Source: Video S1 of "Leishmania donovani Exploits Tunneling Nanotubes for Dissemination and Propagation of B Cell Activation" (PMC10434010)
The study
The authors expose B cells purified from mouse spleens to amastigotes (the form of the parasite that lives in the mammalian host) of L. donovani, a cause of visceral leishmaniasis. They ask how B cells and parasites interact, and how this relates to the strong B cell activation seen in the disease.

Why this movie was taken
It is part of the first live-cell description of B cells cultured with amastigotes. Splenic B cells are filmed in a single greyscale panel that appears to be transmitted light; no fluorescent marker is visible. In the study's B cell cultures, amastigotes were generally added at 5 or 10 per cell. No label in the frames shown says which objects are parasites. Frame interval, time since parasite addition and scale are not given. There are 48 frames.

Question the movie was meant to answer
How do the shape and surface of B cells behave over time in the presence of amastigotes, and how do the cells relate to their neighbours?

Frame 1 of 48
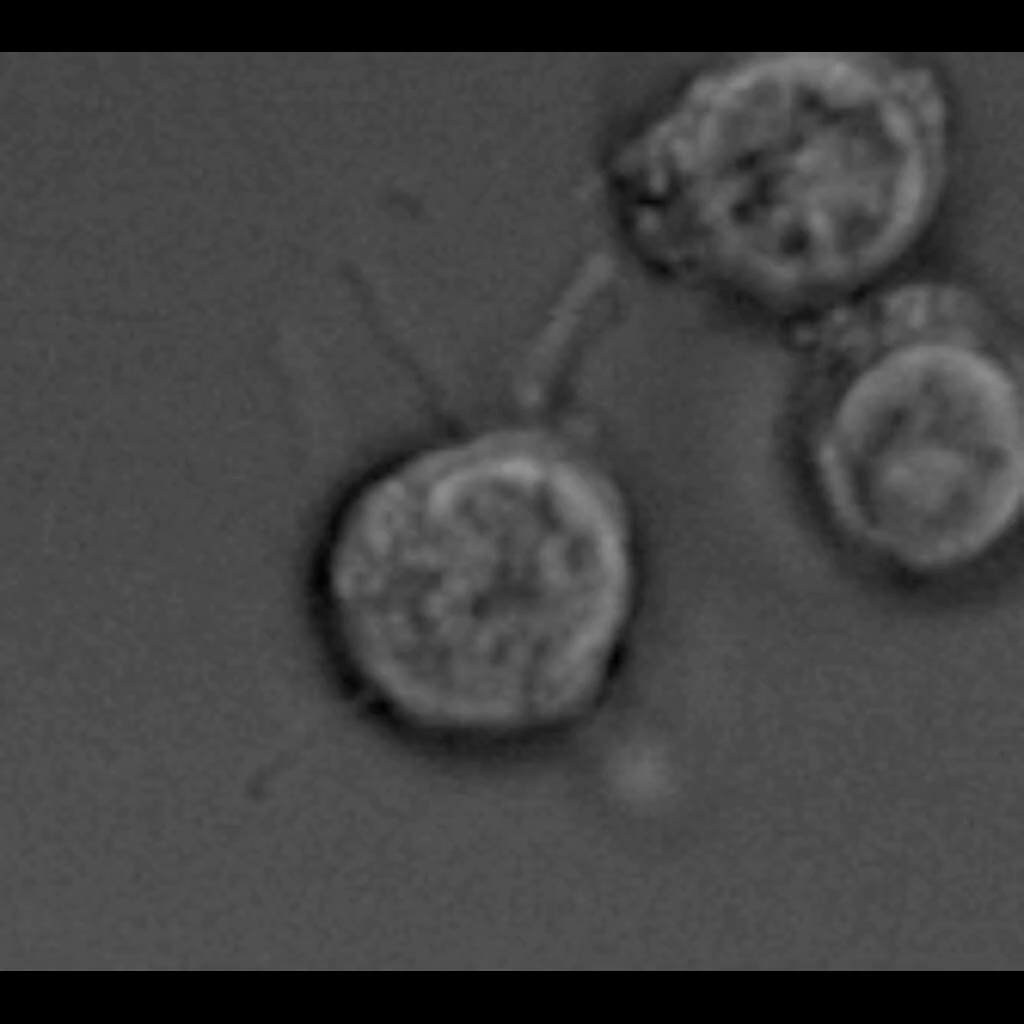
These are B cells from mouse spleen, small lymphocytes in which the nucleus fills most of the body and leaves a thin rim of cytoplasm. Beneath the membrane, a cortical actin network holds the cell round, and its local remodelling pushes out microvilli, filopodia and ruffles. In other work, B cells use such protrusions to probe surfaces and gather antigen through the B cell receptor, whose signalling in turn reshapes actin. L. donovani amastigotes, small ovoid forms a few micrometres long, could engage that receptor or, if taken up, endosomal Toll-like receptors. The experiment asks how the cell surface behaves around them.

At the start, the central B cell is nearly round and intact but already has thin processes. The thickest reaches toward the upper neighbour, and fainter ones project elsewhere. They could be filopodia, a membrane tether between cells or retraction fibres left by movement; whether they grow or shrink will help decide. The two neighbours lie against each other and look polarised, with granular, bumpy cytoplasm gathered to one side of a rounder, probably nuclear region. Internal granules and the blurred body near the central cell cannot be identified as parasites from this image, and one frame cannot show whether parasites caused these shapes.

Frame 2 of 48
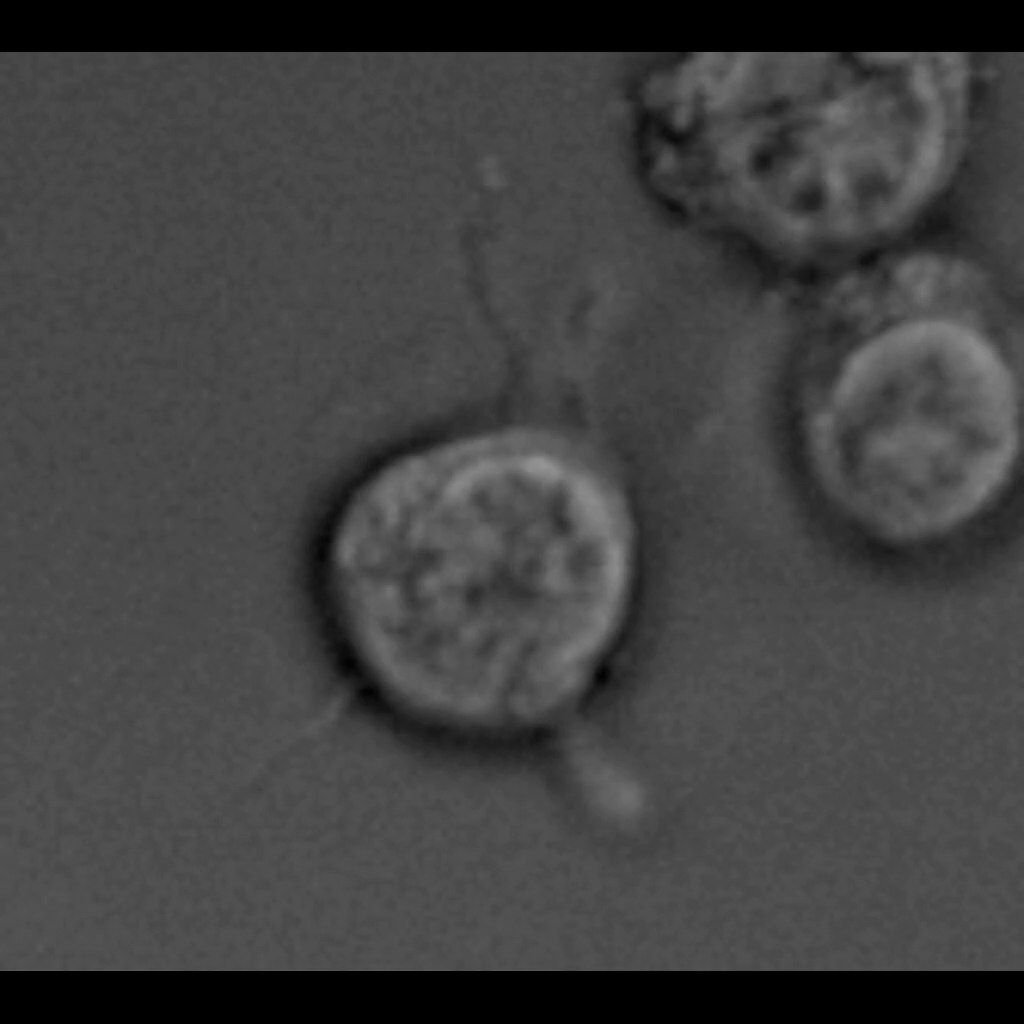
The central B cell keeps its body round and in place but turns slightly as a whole, by roughly 10°, so part of the change in its thin processes is carriage by the body rather than separate activity. Its internal texture and the blurred body below shift the same way around the cell. The thick process that reached toward the upper neighbour is now only a blur, and a long, curved process stands beside it, perhaps one of the fainter ones carried round and refocused. Losing that line to the neighbour argues against a lasting tether. Flexible, probably actin-based protrusions would fit, but growth or retraction is not shown.

The blurred body below the cell now looks joined to it by a short stalk, so the earlier separate body may have been the tip of a protrusion. It could also be a particle or parasite held by the membrane; the image cannot distinguish these.

The two neighbours remain in contact, which suggests that they adhere to each other. The upper one moves farther from the central cell, while the lower one slides past at almost the same distance.

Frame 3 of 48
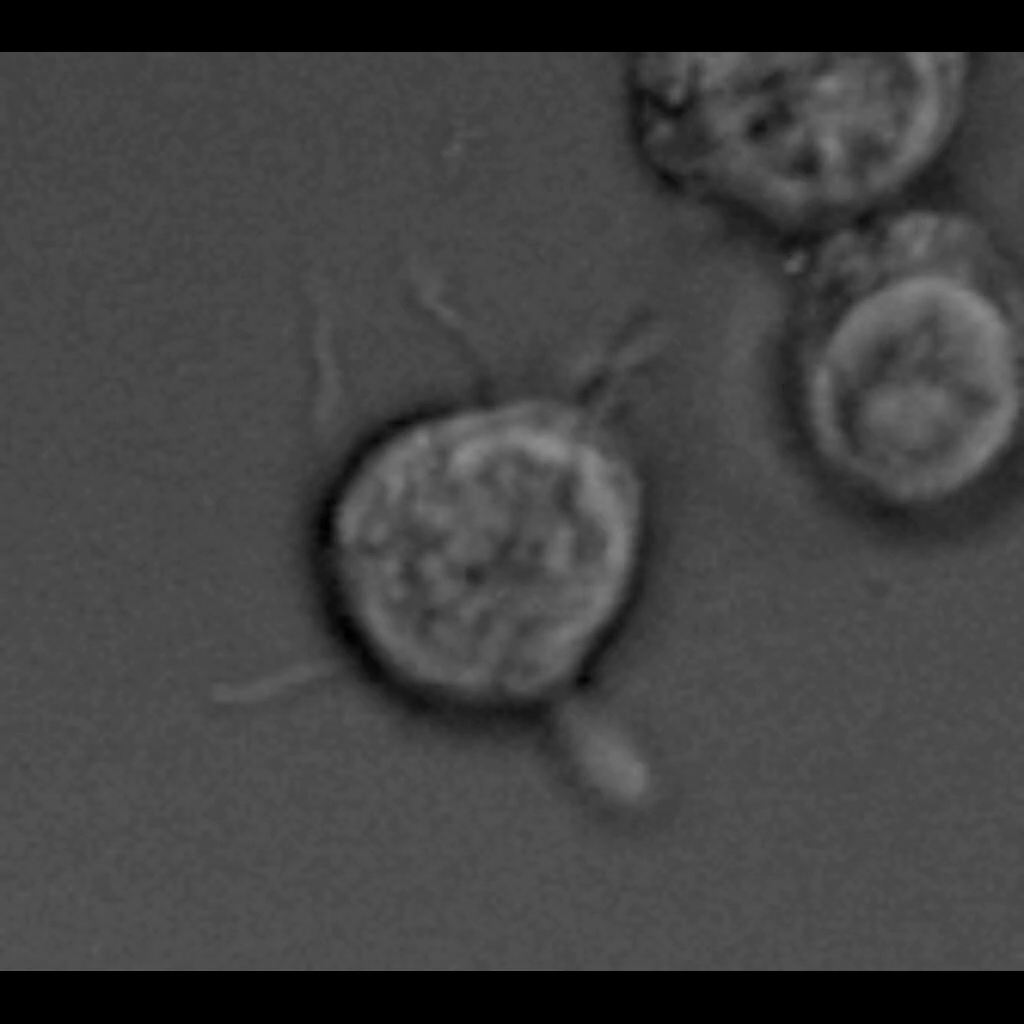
The central B cell keeps reworking its surface while its body stays round, as expected if a stable cortex carries short-lived or mobile protrusions. The long curved process is no longer recognisable. Several shorter, wavy ones now stand on the upper side, two of them angled toward the neighbours without visibly reaching them. The process on the lower flank has swung to a new angle and looks more distinct, so some of this change is pivoting and focus rather than new growth. Actin turnover probably adds to it, but a single interval cannot separate the two.

The stalked body stays at the same site and moves with the cell, which strengthens the case for attachment. Its smooth ovoid form fits either a bulbous protrusion or a bound particle, possibly an amastigote.

The two neighbours remain in contact and shift in the same direction as the central cell, but farther. Part of this may be drift, so moving together is weaker evidence for adhesion than I suggested.

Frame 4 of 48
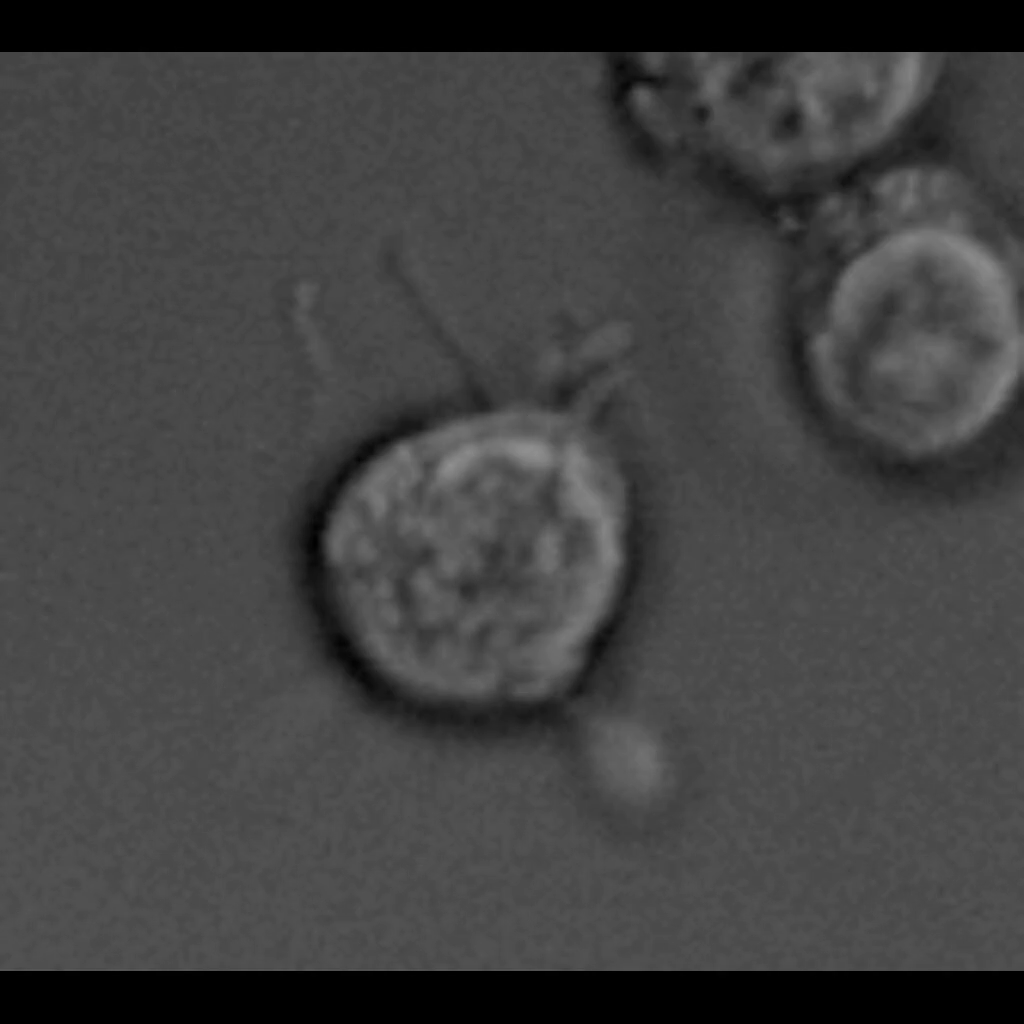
The central B cell keeps some protrusions while reworking others, so its surface is less transient than the earlier frames implied. The two processes on its upper side appear to persist from the same bases: one has straightened from a wavy line, and the other is still kinked near its tip. An actin core or tension could straighten a filopodium, but a flexible process could also simply swing into the focal plane. The pair facing the neighbours now looks shorter and blunter, through partial retraction, folding or tilting. The lower flank process has faded to a blur, so it may only have left focus.

The ovoid body stays beside the cell but is rounder and slightly farther out, and its stalk is no longer clear. A tilting tether or a loosening attachment would both fit.

The neighbours move mainly away from the central cell while it shifts slightly sideways, so uniform drift cannot explain all the motion. Their continued contact again favours adhesion.

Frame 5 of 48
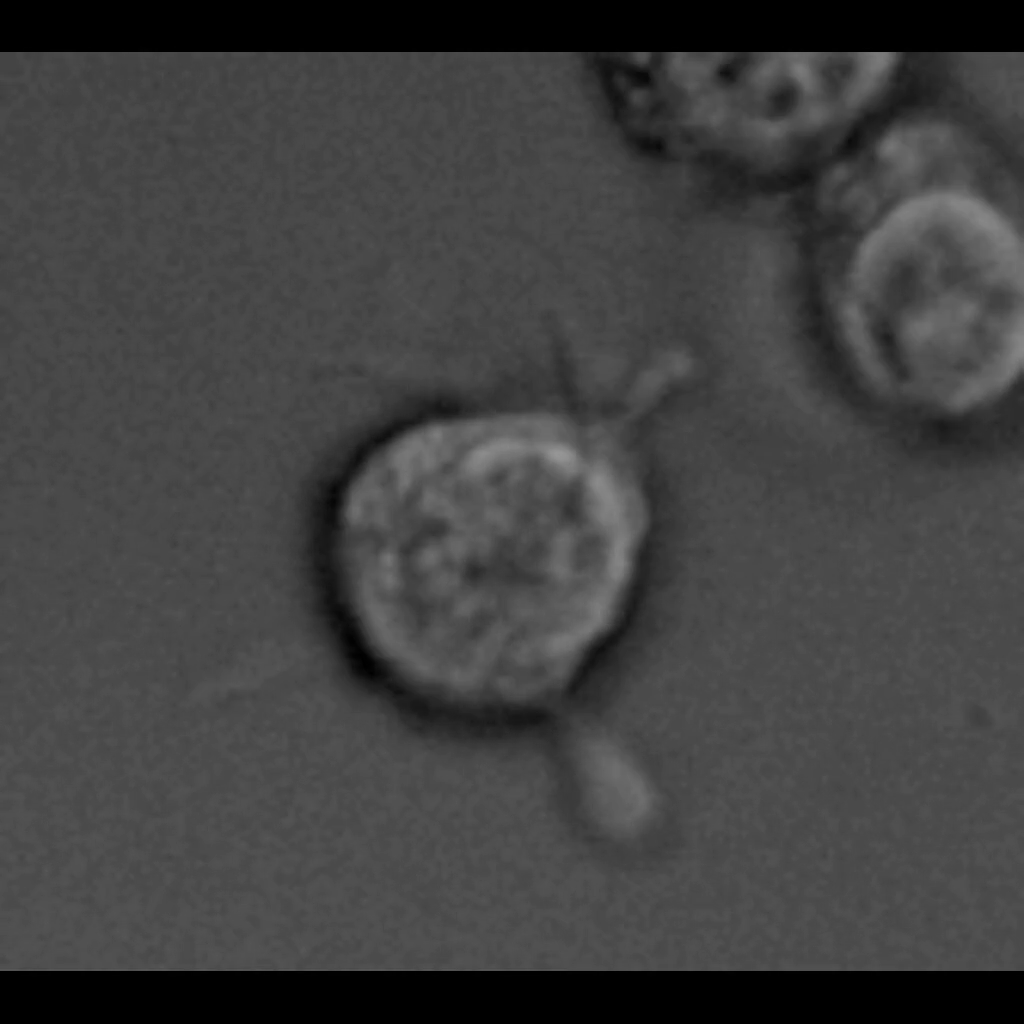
The central B cell keeps its rounded body but turns as a whole by roughly 12°, so the lasting attachments noted on its upper side last frame are partly carried round with it. The two long processes there are no longer recognisable: a faint one now lies almost flat above the cell and a short, straight one stands nearer the neighbours, where the turn would bring it. They could be the old processes tilted and carried along, or new ones. The blunt pair facing the neighbours now appears as one longer process with a knobbed tip, still short of contact, through extension, unfolding or merging. The lower flank process is visible again, so its fading was probably loss of focus.

The ovoid body shifts the same way around the cell and is again joined to it by a tapering neck, which argues against the loosening I considered. A membrane-bound bulb or a tethered particle both remain possible.

The neighbours shift apart sideways while staying closely apposed, so their contact probably allows pivoting or sliding. A dark cleft in the lower neighbour's rounded region could be a nuclear fold.

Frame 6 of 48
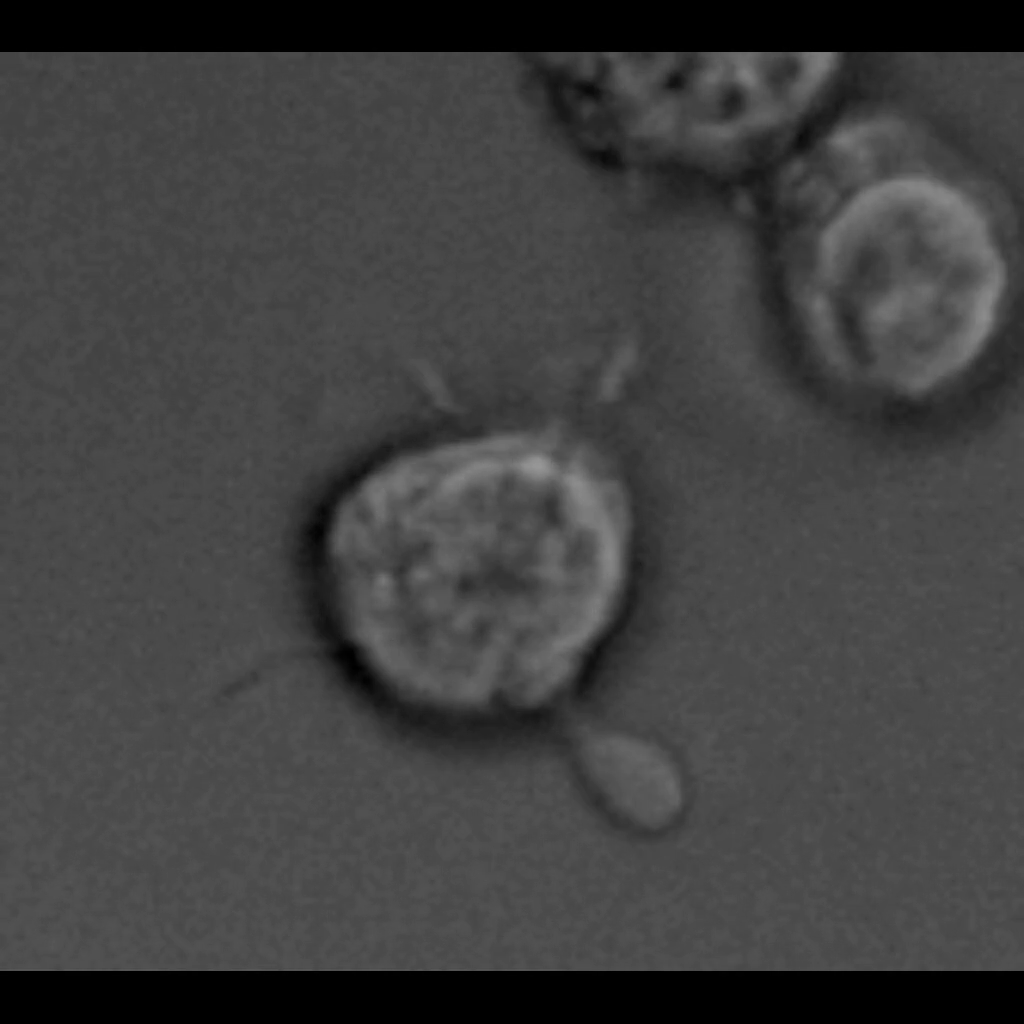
The B cell turns back by roughly 7°, and the ovoid body moves around the margin by about the same amount, so the body is carried with its root rather than clearly swinging on its neck. Now in better focus, the body is a smooth pear shape with a thin, continuous outline and an even interior. That favours a fluid-filled membrane bulb, perhaps a bleb with little cortical actin, over a granular cell fragment. An amastigote remains possible: if the B cell is the usual 6–8 µm wide, the body is about 3 µm long and 1.5 µm wide, and no nucleus or kinetoplast can be resolved either way. A small notch has appeared in the cell margin near the neck, perhaps a local cortical indentation or a surface fold.

The upper processes are now two short rods with blurred bases, and the knobbed tip is no longer recognisable; carriage by the turn, retraction and focus cannot be separated.

The neighbours stay in contact, but the upper one moves farther, again fitting a sliding or pivoting contact. The lower one's cleft persists, so it is a lasting structure, still possibly a nuclear fold.

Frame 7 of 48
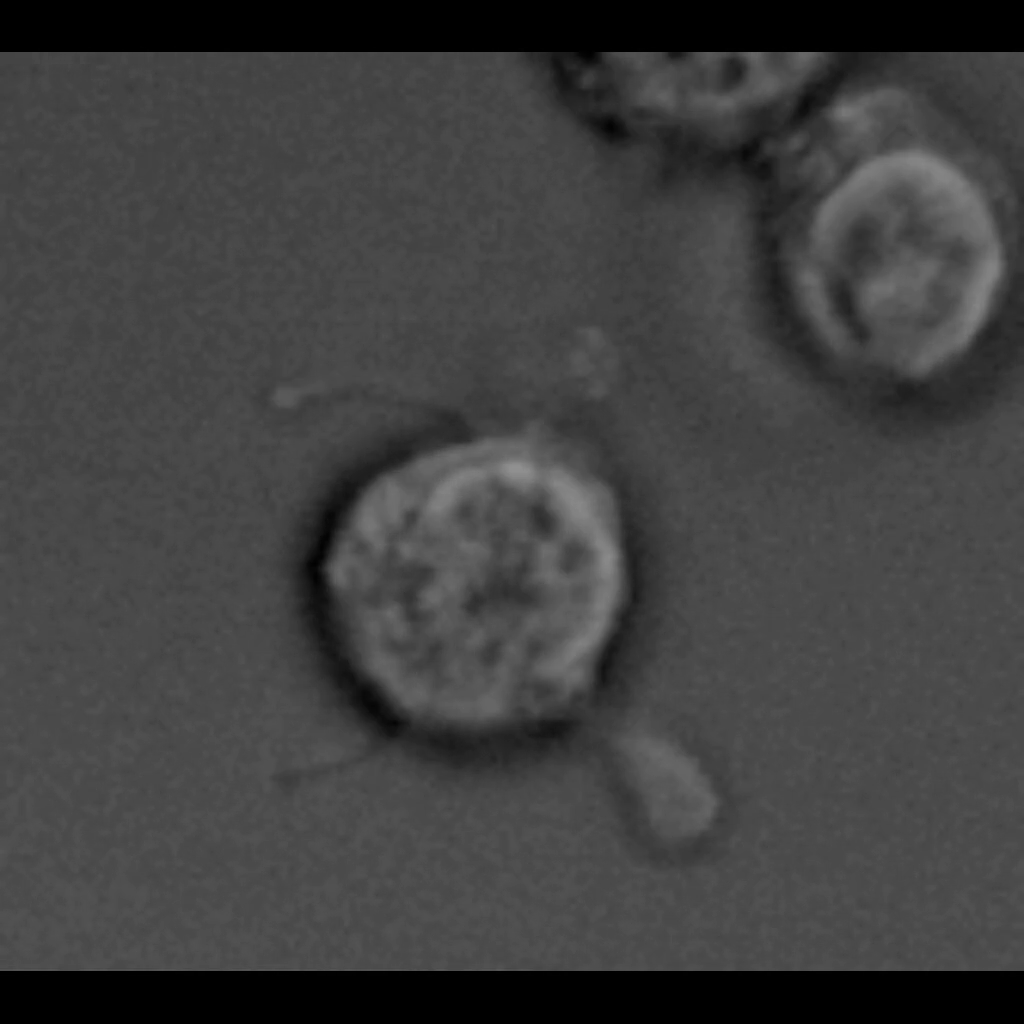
The central B cell keeps turning back as a whole, by roughly 9°, and carries its protrusions with it. The lower flank process, a dark spot that may be the former marginal notch, the bright internal arc and the stalked body all shift the same way around the cell. The amounts differ, with the stalked body lagging, so flexible attachments or independent movement must also contribute.

The upper process away from the neighbours is now long and curved with a knobbed tip, and has probably swung into the focal plane, though it could have grown. The one facing the neighbours is only a blurred patch, perhaps tilted out of focus.

The ovoid body has become blunter and more angular, with a less distinct outline. A soft membrane bulb could deform this way, but tilting or defocus of a more rigid amastigote would look similar.

The neighbours move farther from the central cell while staying in contact, and the cleft in the lower one persists.

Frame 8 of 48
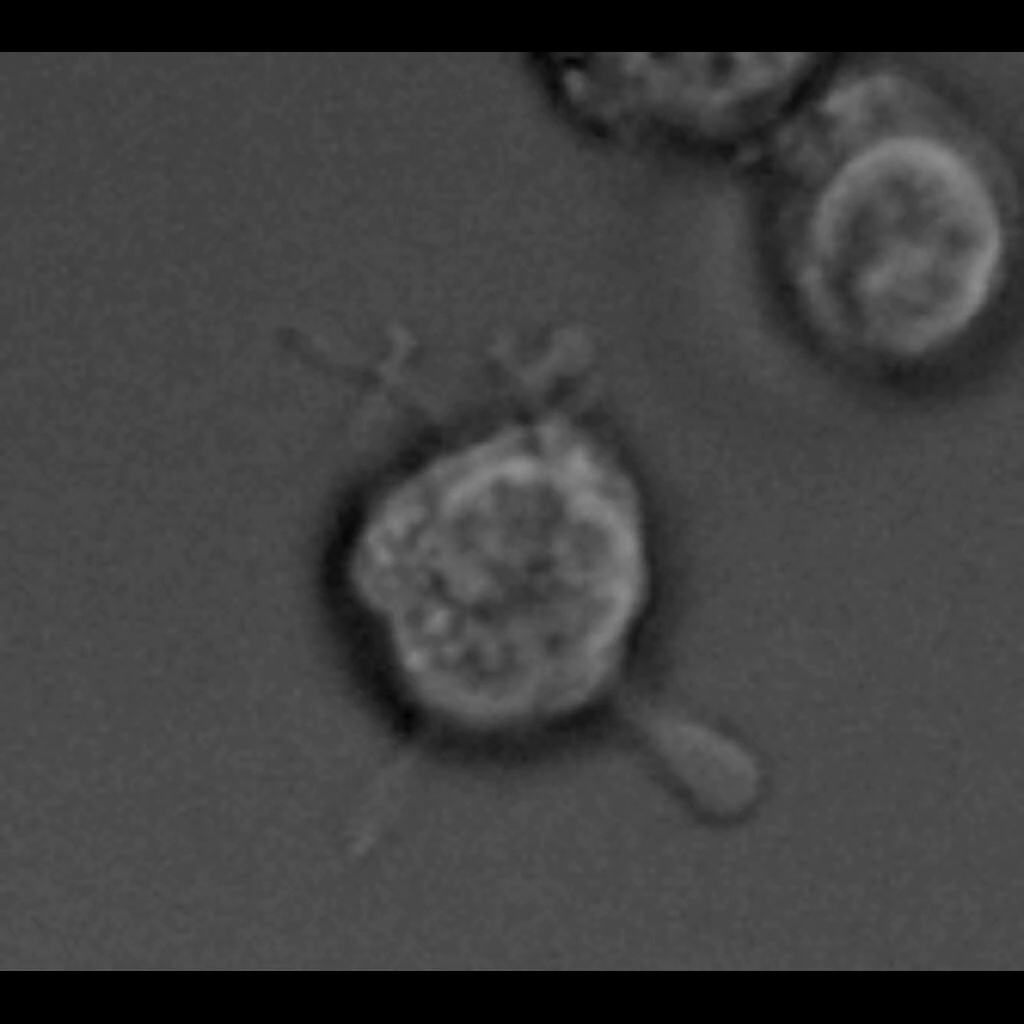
The central B cell now deforms its body as well as its protrusions, so the stable round cortex I described is not fixed. Its margin is drawn into a corner beneath the processes facing the neighbours, and a shoulder bulges from the opposite flank above a shallow indentation. Uneven cortical actomyosin tension or local actin assembly could do this, perhaps as an early step toward polarising; one interval cannot show whether it lasts.

The blurred patch at that corner resolves into kinked, apparently forked processes. They may branch or simply overlap, and they still stop short of the neighbours. The long knobbed process gives way to a fainter, kinked group. The lower flank process swings well around while the internal arc barely turns, so it pivots largely on its own.

The ovoid body regains a smooth teardrop outline and tapering neck, so its angular look was temporary. This fits a flexible attachment, but an amastigote is not excluded. The neighbours remain in contact, and the lower one's cleft is fainter, perhaps through focus.

